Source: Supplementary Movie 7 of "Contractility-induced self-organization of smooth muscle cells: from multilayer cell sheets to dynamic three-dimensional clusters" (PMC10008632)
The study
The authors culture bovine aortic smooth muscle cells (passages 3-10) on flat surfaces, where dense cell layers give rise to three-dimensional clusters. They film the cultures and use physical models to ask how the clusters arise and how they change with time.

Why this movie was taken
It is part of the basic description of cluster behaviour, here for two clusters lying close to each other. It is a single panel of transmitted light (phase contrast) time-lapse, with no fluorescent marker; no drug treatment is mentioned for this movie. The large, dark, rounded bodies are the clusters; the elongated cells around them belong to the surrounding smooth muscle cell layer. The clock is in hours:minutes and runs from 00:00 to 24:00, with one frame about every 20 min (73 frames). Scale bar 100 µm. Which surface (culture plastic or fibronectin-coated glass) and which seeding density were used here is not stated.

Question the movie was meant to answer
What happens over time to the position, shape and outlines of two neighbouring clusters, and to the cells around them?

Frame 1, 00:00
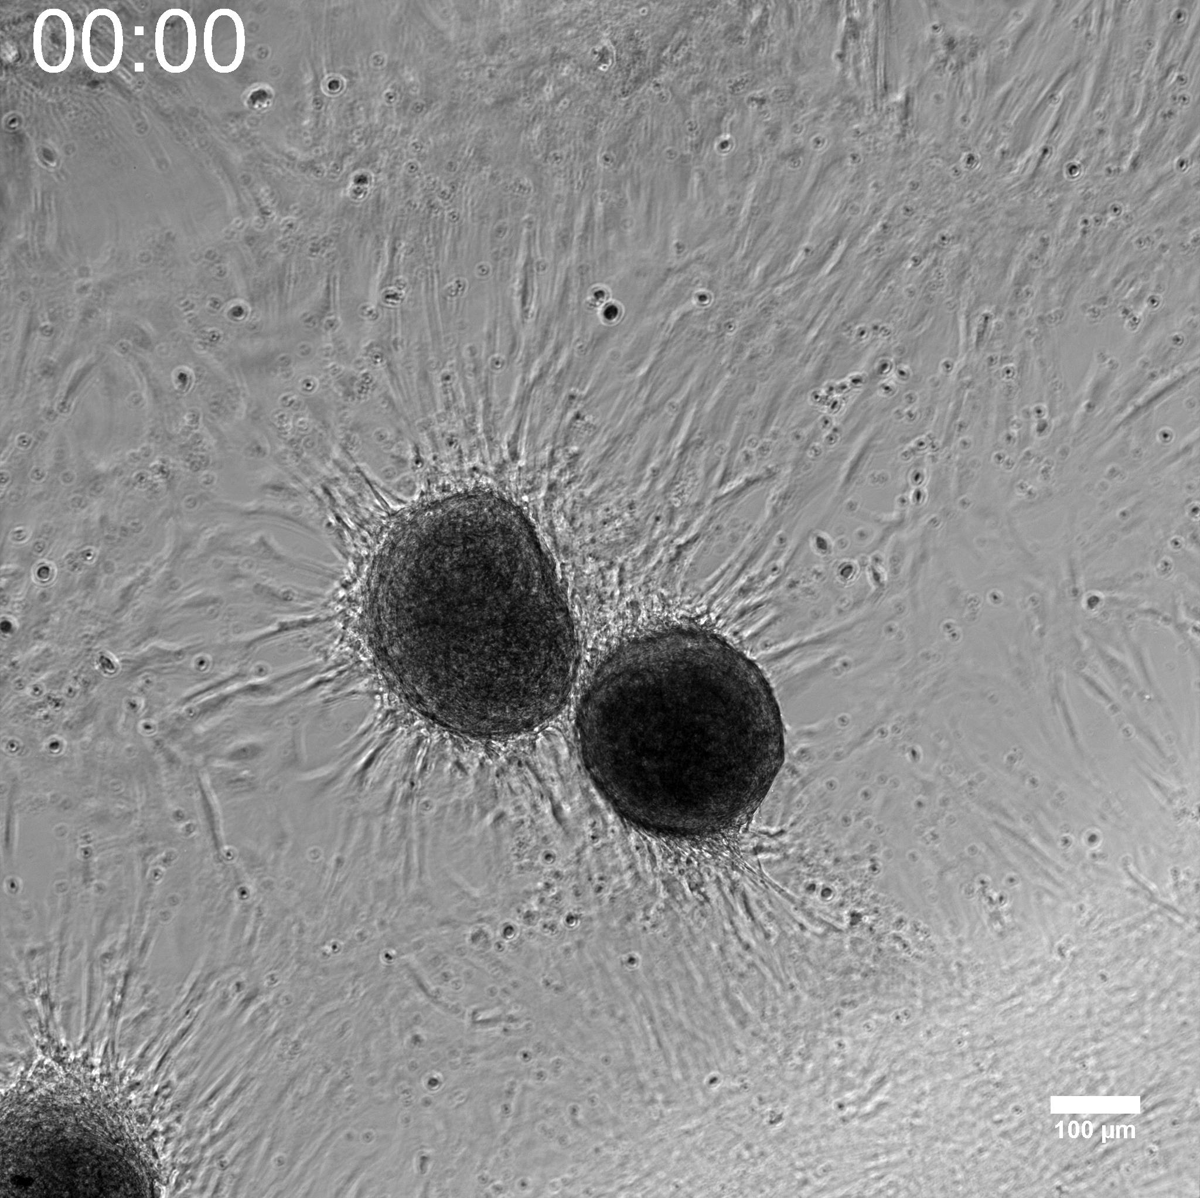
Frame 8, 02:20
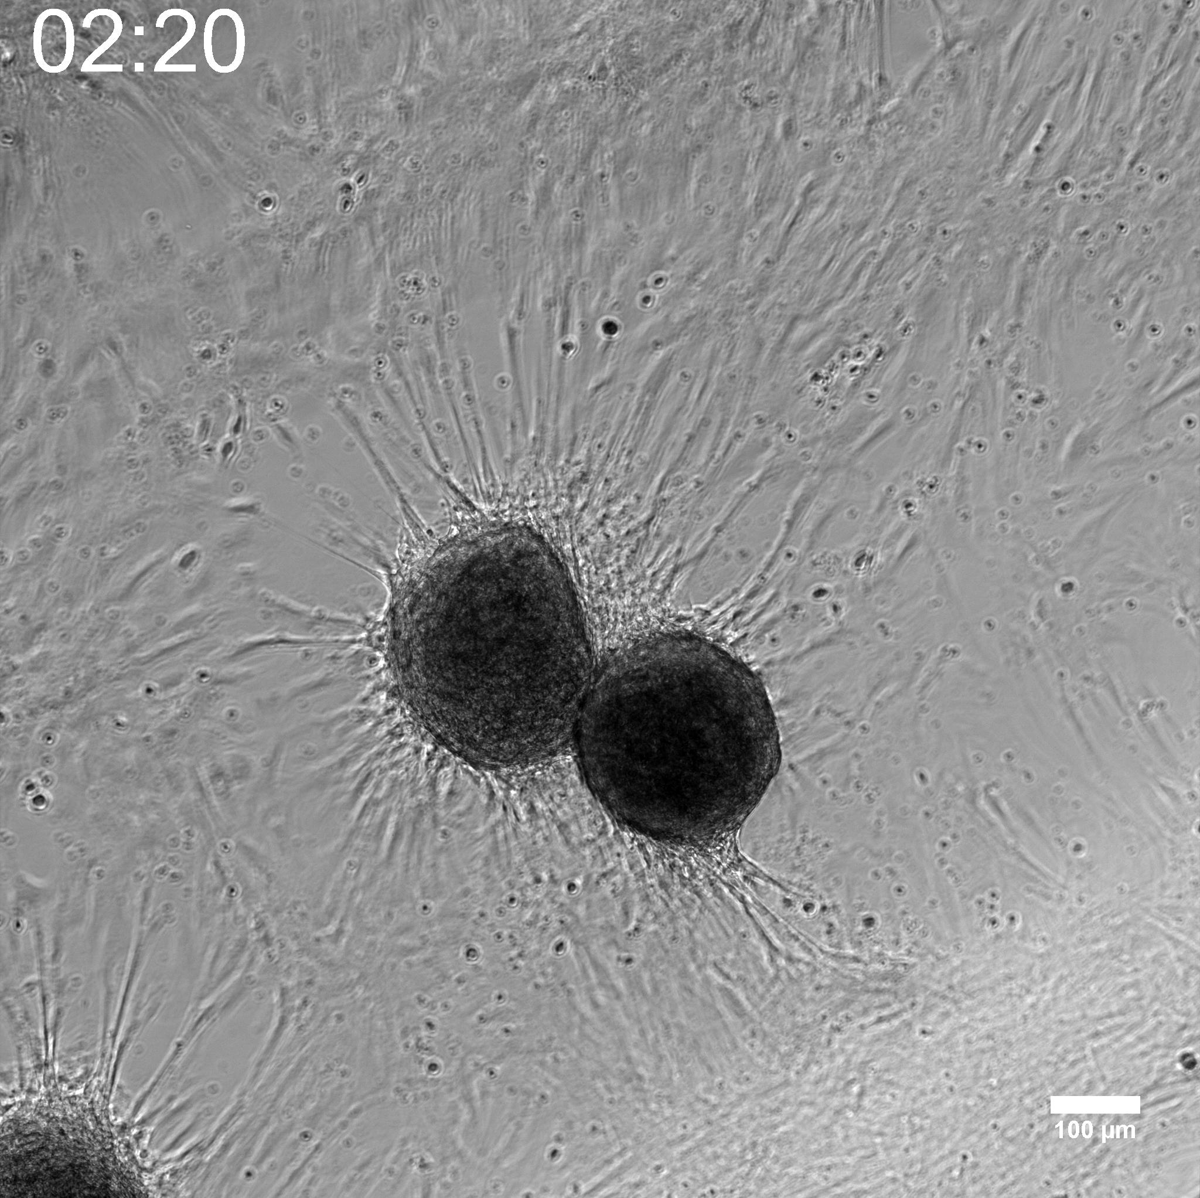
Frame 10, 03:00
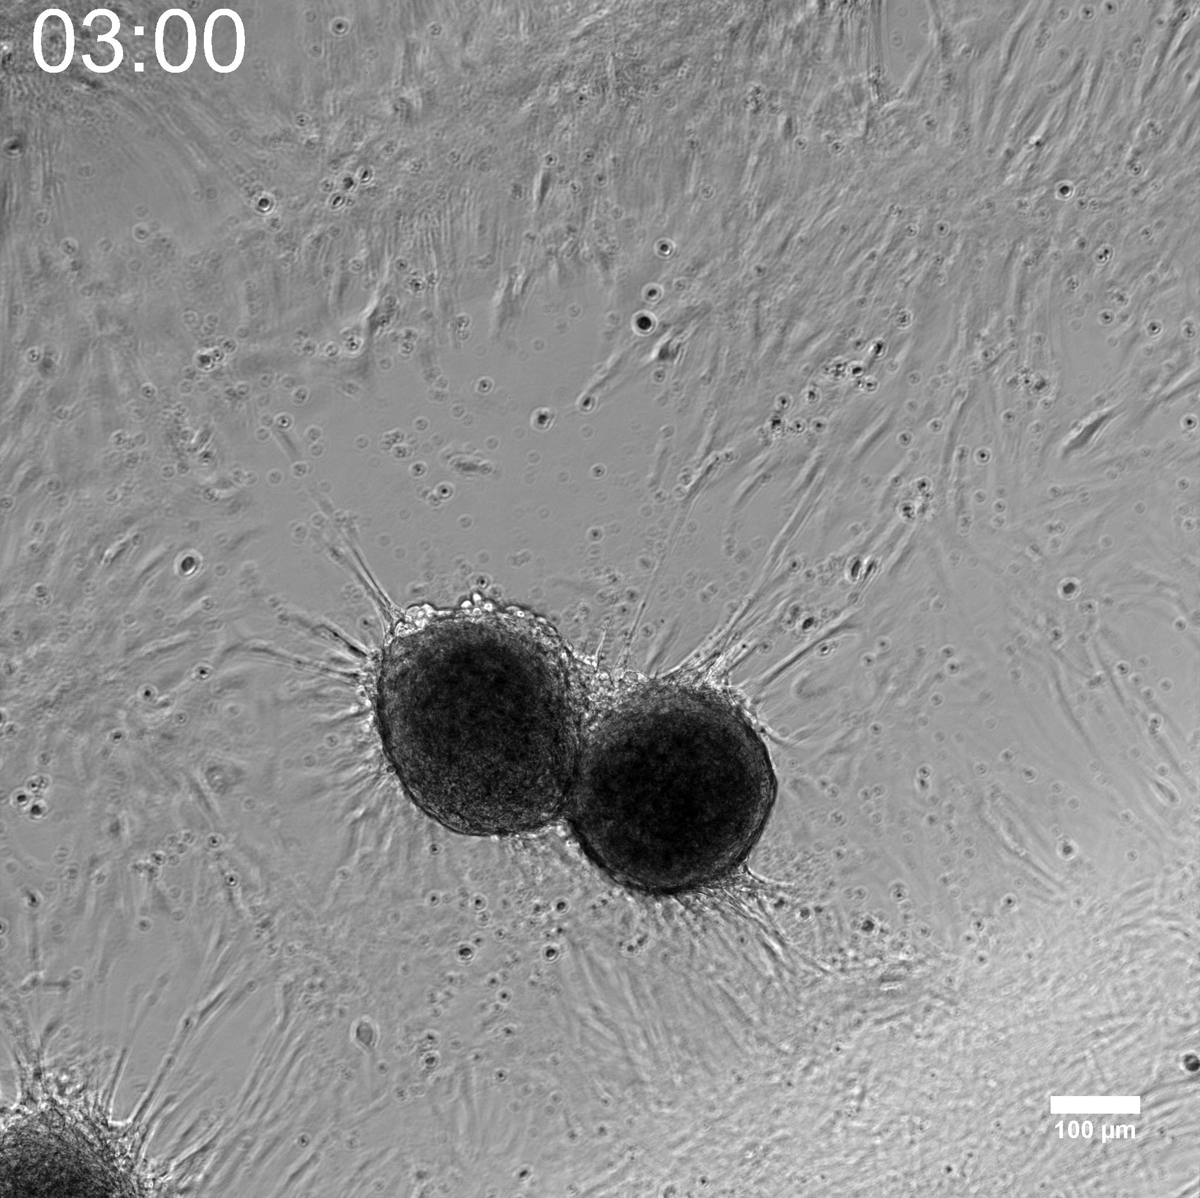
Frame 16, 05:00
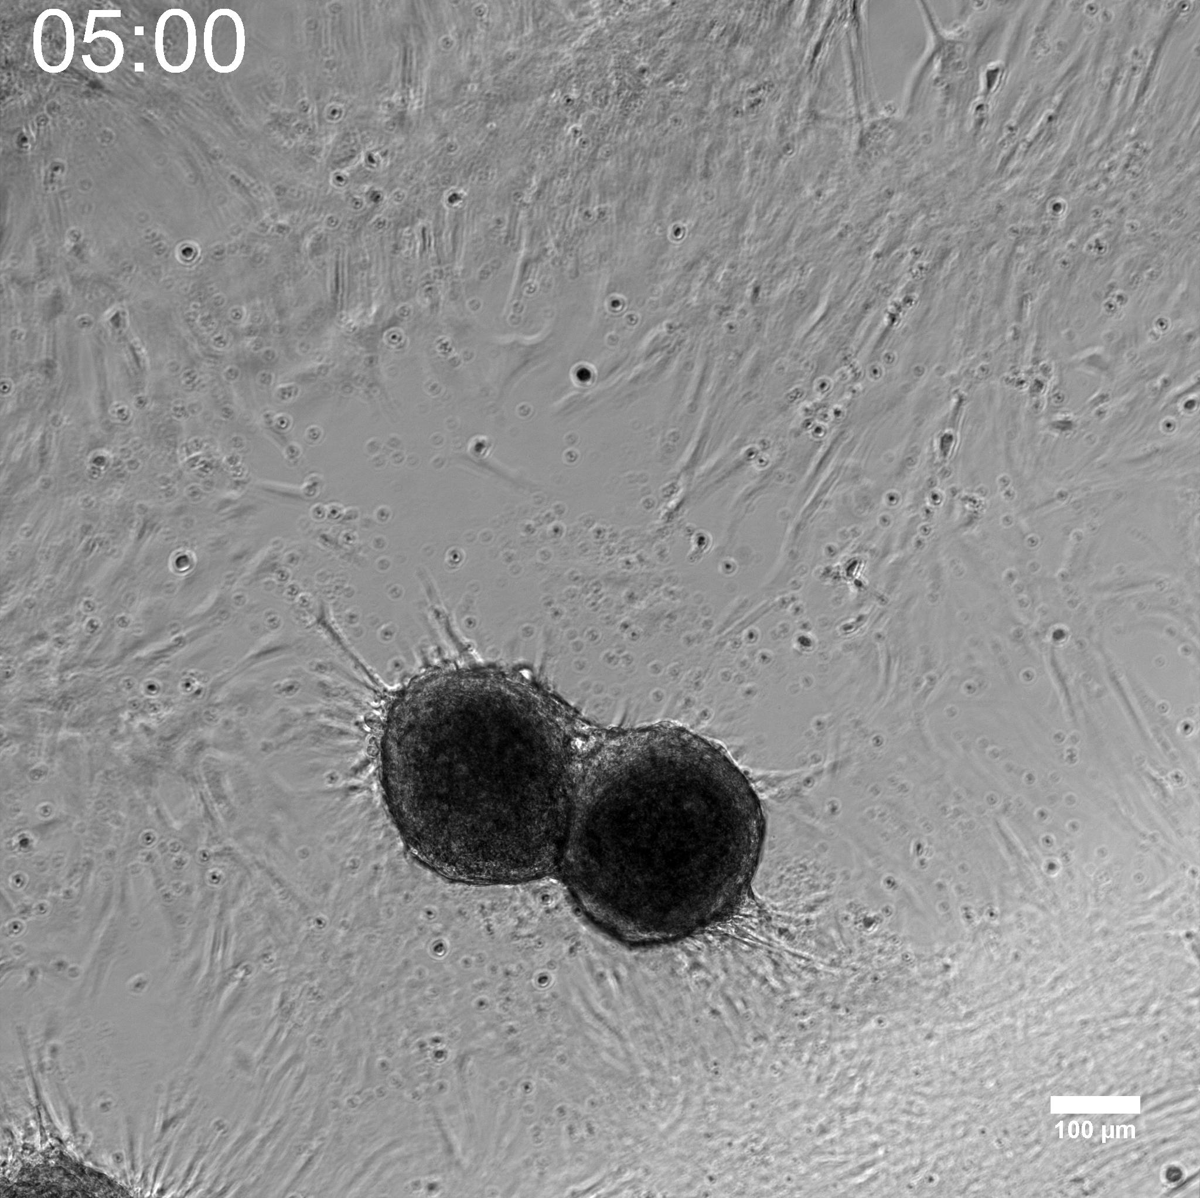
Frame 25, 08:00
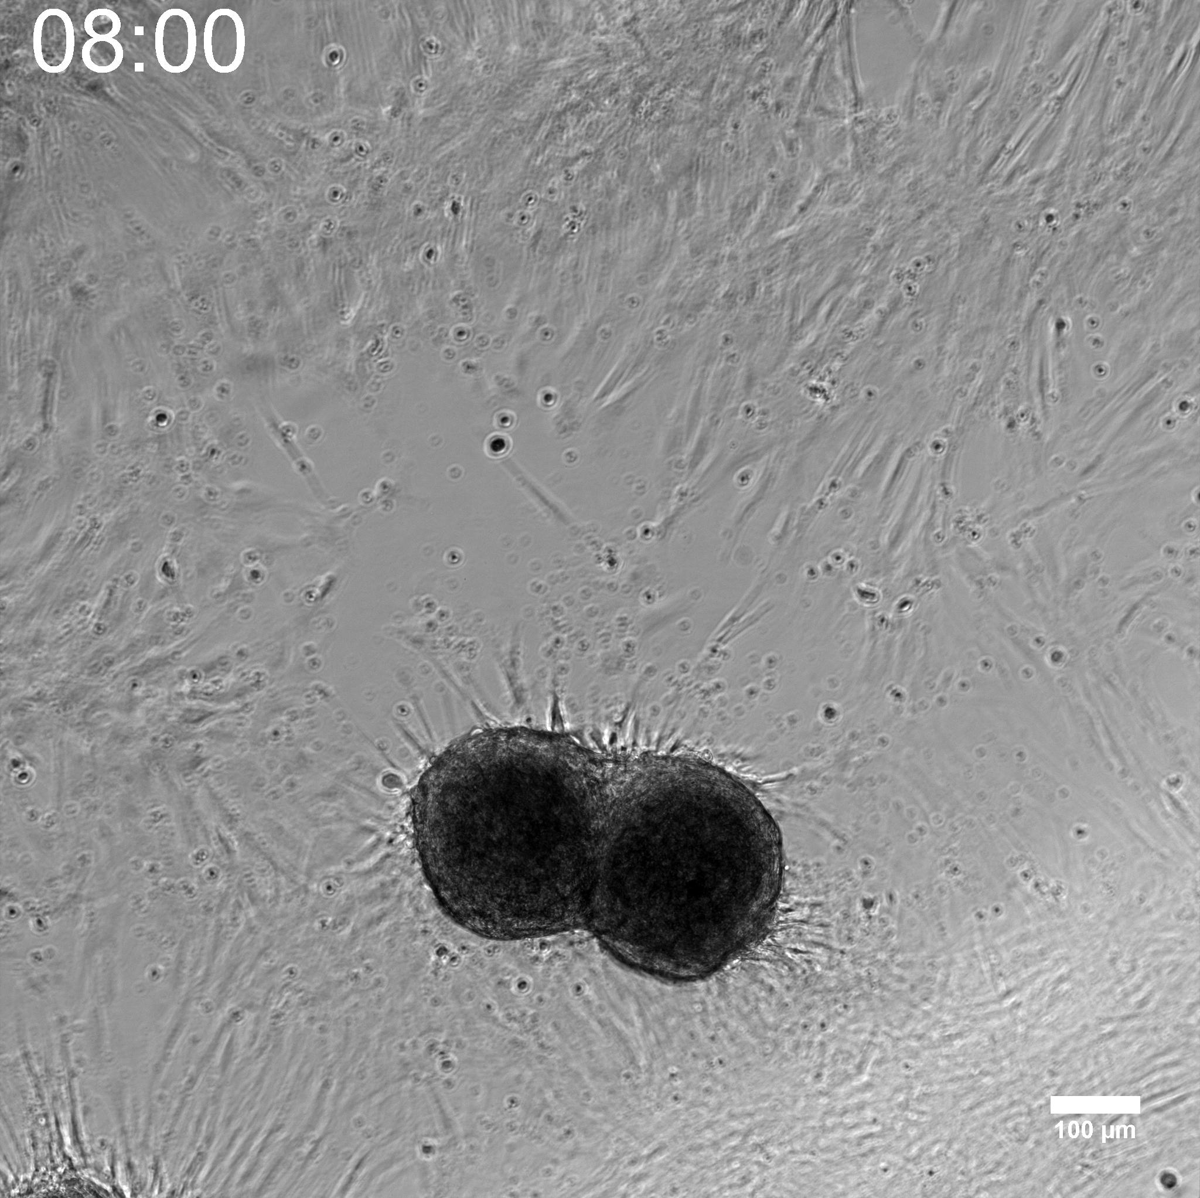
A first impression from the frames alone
Avalanche-like failure of many anchors within about one frame interval, preceded by visible stretching. Seen: from about 01:20 to 02:20 the radiating cells behind the ovoid cluster become long and straight, with clear lanes between them. By 02:40 most have lost their span together, a bare zone has opened and both clusters have jumped. Later strand losses are mostly single and cause no clear jump. Inference: load sharing among parallel anchors allows a cascade, in which each loss overloads its neighbours. This resembles fracture more than independent detachment. Approach and contact with the second cluster may have raised the load on the far-side anchors and so triggered the break.

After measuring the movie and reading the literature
Muscle-cell clusters lurch when their anchors tear
Dark balls of smooth muscle cells are tied down by stretched neighbouring cells, and when most ties on one side of a touching pair tear within about 20 minutes the pair lurches several times faster than before; whether each lost tie overloads the next one could not be tested.

Not tested, said first: whether one lost anchor overloads the next. Frames are 20 min apart, no force was measured and no strand was cut. The angular measurement was made in two events only, both in what appears to be one cluster.

Clusters of smooth muscle cells stay tied to the surrounding layer by long radial cells. Behind the ovoid cluster these ties become more radial, and bare lanes open, during the first 2 h 20 min while the far layer hardly moves. Between frames 8 and 9, eight of eight angular bins behind the pair (60-130 deg) lose texture, mean 12.8 to 4.5. The ovoid speeds up from 15-28 to 140 µm/h and the round cluster from at most 10 to about 90-100 µm/h; both slow over about an hour. The background shifts 0.6 px or less. The observation is confirmed, with limits. The edges of the arc thinned beforehand (50, 130 and 140 deg), some threads remain at frame 9, and the right flank follows over the next hour. The left sector had clearer lanes yet did not break with the rear, so visible stretching did not predict the site.

One-sided release of tension is the best reading of this event, inferred from motion. Evidence for load passing sideways is weaker. In Movie 9 loss begins in one sector and moves broadly outward over about 2 h 20 while the body speeds up and lurches. But the 180 deg bin falls out of order, the bins follow a moving centre, and the body's motion could stretch each flank in turn.

Of five other movies opened, three show one-sided loss with a large step: Movie 4, where the step is partly shape change, Movie 5, and Movie 9, which is not independent. Movie 6 shows piecemeal loss with small steps; Movie 3 could not be tracked. Contact with a second cluster is therefore not required in general, though the pair did draw closer before this break.

The source paper already says anchoring cells stretch and detach when contraction exceeds adhesion, and that tear-off is progressive until the last bundle goes. Fig. S5a plots velocity bursts for Movie 5 without linking them to anchors. Fig. 4, which shows fusion, plots only neck radius. What is left is the rear break with its jump in Movie 7 and the order of loss in Movie 9. Stretched epithelial sheets crack in runs and pauses. This is a new case of a known kind.

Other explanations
1. Common cause: all rear strands pass threshold together because the cluster loads them equally, no cascade. For: eight of eight bins fall in one interval. Against: later loss on the right flank and the broadly outward order in Movie 9. About 0.35; not separable within 20 min.
2. Peeling of a coherent sheet edge instead of separate anchors. For: clean bare zone and a row of rounded cells on the cluster edge; the paper models holes as brittle fracture. Against: discrete strands and lanes just before. About 0.35, as a contributor that overlaps the others.
3. Independent random detachment. For: gradual thinning at 50, 130 and 140 deg before the break, and piecemeal loss in Movie 6. Against: simultaneous fall of eight bins. About 0.05 for the main break.
4. Dish disturbance, stage or focus. Against: shift 0.6 px or less, surrounding layer intact. A brief disturbance between frames that left no shift cannot be excluded. About 0.03.
5. Contact or approach of the second cluster as the trigger in this movie. For: approach before the break. Against: not required in Movies 4, 5, 9. About 0.25 as a contributor.

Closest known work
Nearest: PMC10008632 (source, opened). Same cells, stretched anchors, contraction-driven detachment, progressive tear-off ending in a last-bundle break, fracture language for holes. Left as new: description of the one-interval rear break in a touching pair with its jump, and the broadly outward order of loss in the later movie.
PMC11525174 (opened by passages): suspended epithelial sheets stretched to about 300% strain; cracks advance with rapid runs and pauses. Differs: external stretch and failure along cell-cell junctions, not anchors around a self-contracting cluster.
PMC2925891 (not opened): cooperative behaviour of receptor-ligand bonds, molecular scale.
PMC6137025 (not opened): multicellular detachment in ovarian cancer; mechanism not checked.
Six searches found no anchor cascade around smooth muscle clusters; a limited test.

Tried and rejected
Stage, brightness and focus jumps: no event of the right size. Centroid tracking gave a false 112 px step at frame 1-3... of the listing's first step (mask merging or largest-object switch) and failed in Movie 3 (segmented area about 302 px); both discarded. A 10.1 px step at frame 15 of Movie 6 was not explained and is not counted. Patch tracking in the strand zone lost correlation at the break (0.21-0.25), so no recoil speed of strands is given. Lanes and alignment as predictor of the failure site: came out against, the left sector scored higher and held. My earlier statement that the arc showed no decline beforehand was too strong: its edges thinned first. Second cluster as a general requirement: rejected.

